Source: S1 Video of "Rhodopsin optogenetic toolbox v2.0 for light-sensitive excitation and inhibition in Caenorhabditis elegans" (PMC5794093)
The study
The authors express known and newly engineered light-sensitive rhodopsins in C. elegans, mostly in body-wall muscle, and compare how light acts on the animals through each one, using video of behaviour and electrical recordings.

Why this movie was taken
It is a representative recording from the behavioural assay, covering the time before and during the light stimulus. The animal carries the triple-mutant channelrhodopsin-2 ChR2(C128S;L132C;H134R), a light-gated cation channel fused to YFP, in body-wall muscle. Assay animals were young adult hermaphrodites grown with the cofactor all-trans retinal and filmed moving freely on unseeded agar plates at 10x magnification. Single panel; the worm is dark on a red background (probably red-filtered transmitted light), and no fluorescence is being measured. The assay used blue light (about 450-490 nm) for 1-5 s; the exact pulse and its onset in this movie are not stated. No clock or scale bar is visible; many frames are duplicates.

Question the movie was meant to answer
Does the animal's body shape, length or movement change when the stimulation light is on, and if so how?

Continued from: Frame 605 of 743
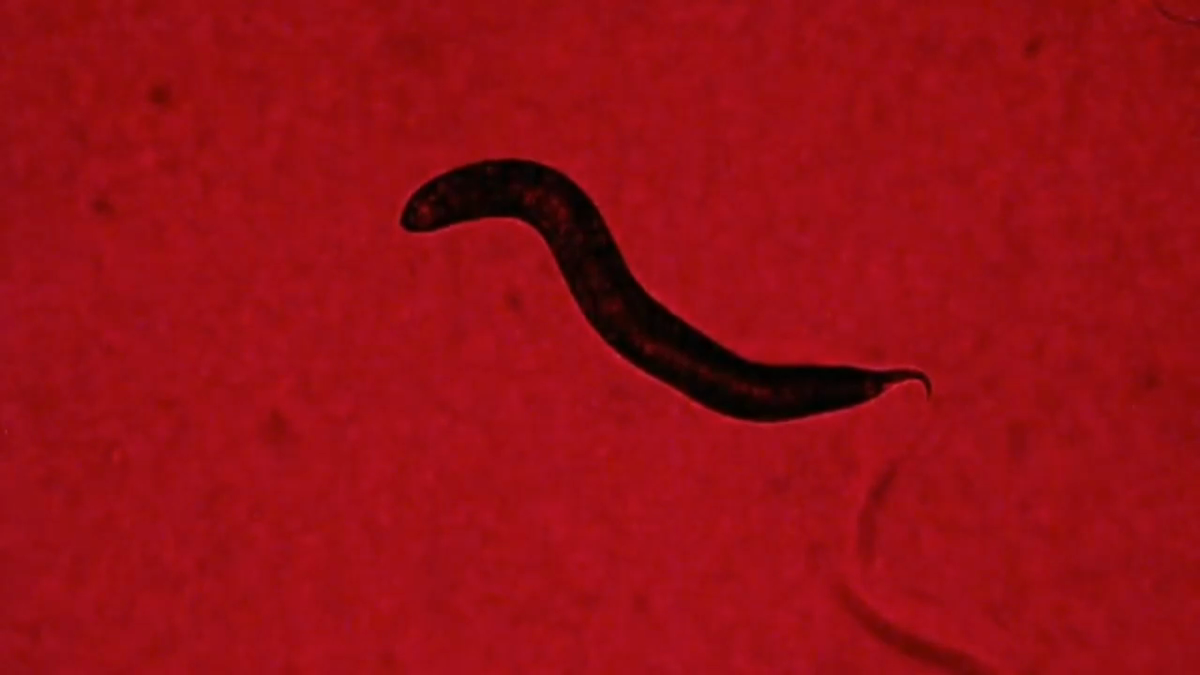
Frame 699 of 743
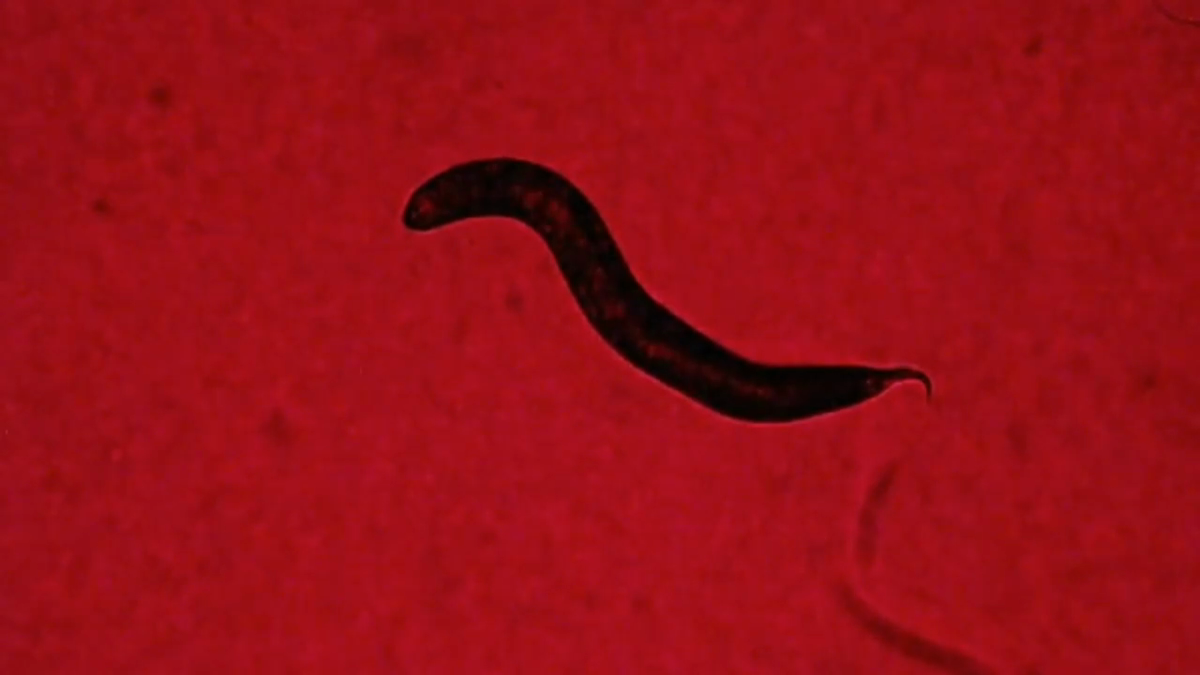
The worm's body-wall muscle stays locked in the arrested posture, and the head is now almost still. It turns back into the anterior bend by only about 5 degrees, partly in a small step at the start and partly as a very slow creep, moving the nose by less than 1% of body length. The plate is also still: the trunk bends and hooked tail keep their place beside the old groove, no wave passes backward, and the animal gains no thrust.

Length and girth do not measurably change, so opposing muscle rows are probably still balanced under tension, with neither further shortening nor relaxation back toward the pre-light length. The earlier head release has therefore not grown into a locomotor wave and was not the start of recovery. Such a prolonged arrest fits lasting ChR2 depolarisation. If the light ended when the label vanished, slow C128S closing would explain the persistence, but the movie cannot rule out continued illumination.

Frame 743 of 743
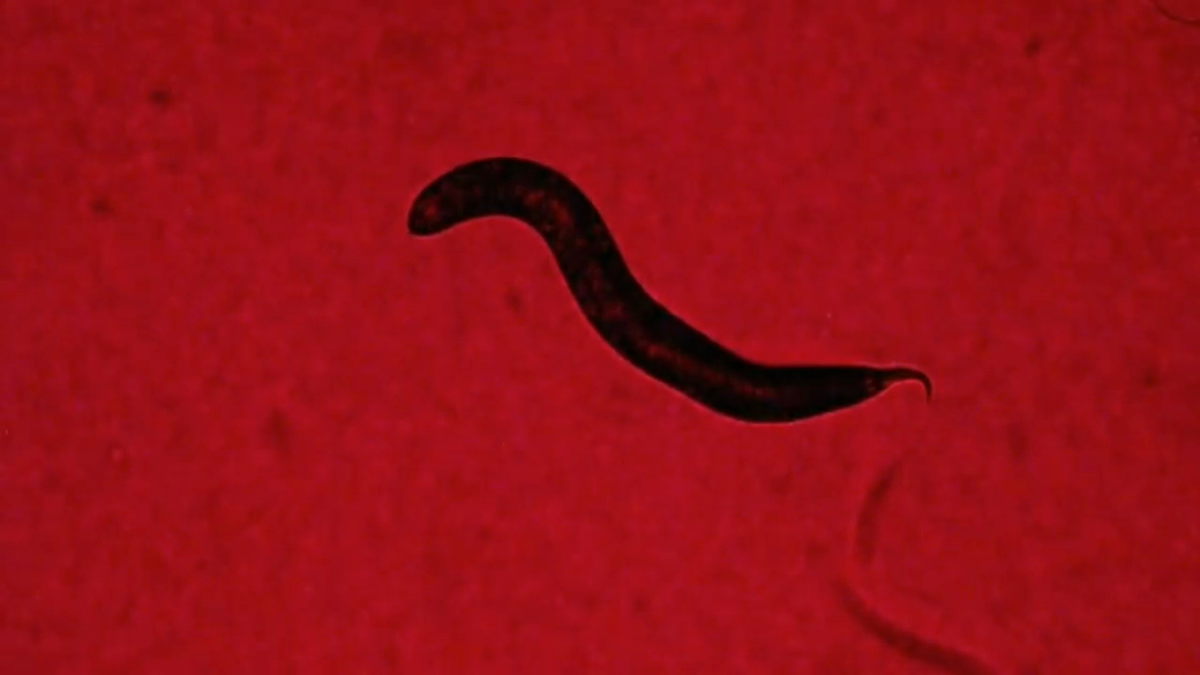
The worm ends the movie with its trunk body-wall muscle still arrested, while its head creeps further into the anterior bend. The nose drifts slowly and steadily inward by only about 1% of body length. The trunk bends, hooked tail and old groove stay fixed, so the head moves without the plate and no wave passes backward.

Tension on the inner side of the head is probably rising slightly, either from residual motor-neuron input or from a shift between rows that ChR2 still depolarises. This continues the slow inward creep of the last interval. It is not locomotion: length and girth do not measurably change here, so neither relaxation nor further shortening is evident.

Over the whole movie, the labelled light was followed within about 20 frames by a shortening of about 13% and a thickening of about 5%, and then by loss of the travelling wave. The animal is still about 14% shorter than before light, although its girth has slipped back almost to the pre-light value. This fits lasting muscle depolarisation without recovery. Slow C128S closing could explain it if the light ended with the label, but the movie does not show when it ended.

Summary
*C. elegans* crawls when motor neurons alternate contraction between dorsal and ventral body-wall muscle, sending bends from head to tail. The retinal-bound channelrhodopsin in that muscle should let blue light depolarise both sides together, admit calcium and override the alternation. There is no clock, so times are frame numbers.

From frame 3 to about 159, the worm crawled forward with alternating head swings, its tail following a groove in the agar, at constant length. The "Light on" label appeared at frame 159 and was gone by 219. The body shortened almost at once, by about 13% by frame 177, with both ends drawing in along the worm's own outline, and it thickened by about 5%. Between about frames 185 and 225, the rear bend opened, the posterior body swung out of its groove and the travelling wave stopped. From then to frame 743, the trunk stayed arrested while the head slowly bent and unbent. Locomotion and length did not recover. Sustained muscle depolarisation probably explains this, but the movie measures neither voltage nor calcium.

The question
Yes: under light, the worm rapidly shortened by about 13%, thickened by about 5% and stopped crawling, holding shallow bends. The movie answers this well for one animal. Shortening is clear between frames 157 and 177 and persists to frame 743, when the worm is about 14% shorter than before light. It is well above the 1% scatter of the crawling baseline and does not depend on how the faint tail tip is traced. The size resembles the roughly 12% reported for ChR2(C128S) in muscle [PMC3080377]. Loss of locomotion is clear from the crawling in frames 3-143 and the fixed trunk from 295 to 743. The label probably marks the light, since in the paper's S3 movie, of another channel, crawling returns after the same kind of label disappears. If so, contraction here outlasts the light, as expected for a slow-closing channel, but the movie does not report the light itself. One animal, without a no-retinal control, cannot prove that the channel caused the change.

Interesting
1. The head keeps bending slowly while the trunk is arrested (frames 295-743). Head motor neurons may partly overcome depolarisation, or opposing rows may shift in tension. The movement is clear; its cause is uncertain. Test by imaging head and trunk muscle calcium while silencing head motor neurons.

2. The posterior body leaves its groove as its bend opens, whereas the anterior bend persists (frames 185-225). This follows the shortening instead of accompanying it. Contraction may be more evenly balanced at the rear, or the anterior may retain more neural input. The regional difference is clear; the explanation is a guess. Test by mapping YFP expression and illuminating each region separately.

3. Girth peaks near frame 209, then slips back almost to its pre-light value by about frame 470, while the body stays short. Relaxation would have lengthened the worm, so the body has probably flattened or lost some contents under sustained muscle pressure; neither is visible. The slow slimming is measurable; its cause is a guess. Test by imaging the cross-section from the side during a long contraction and watching for expelled fluid or eggs.

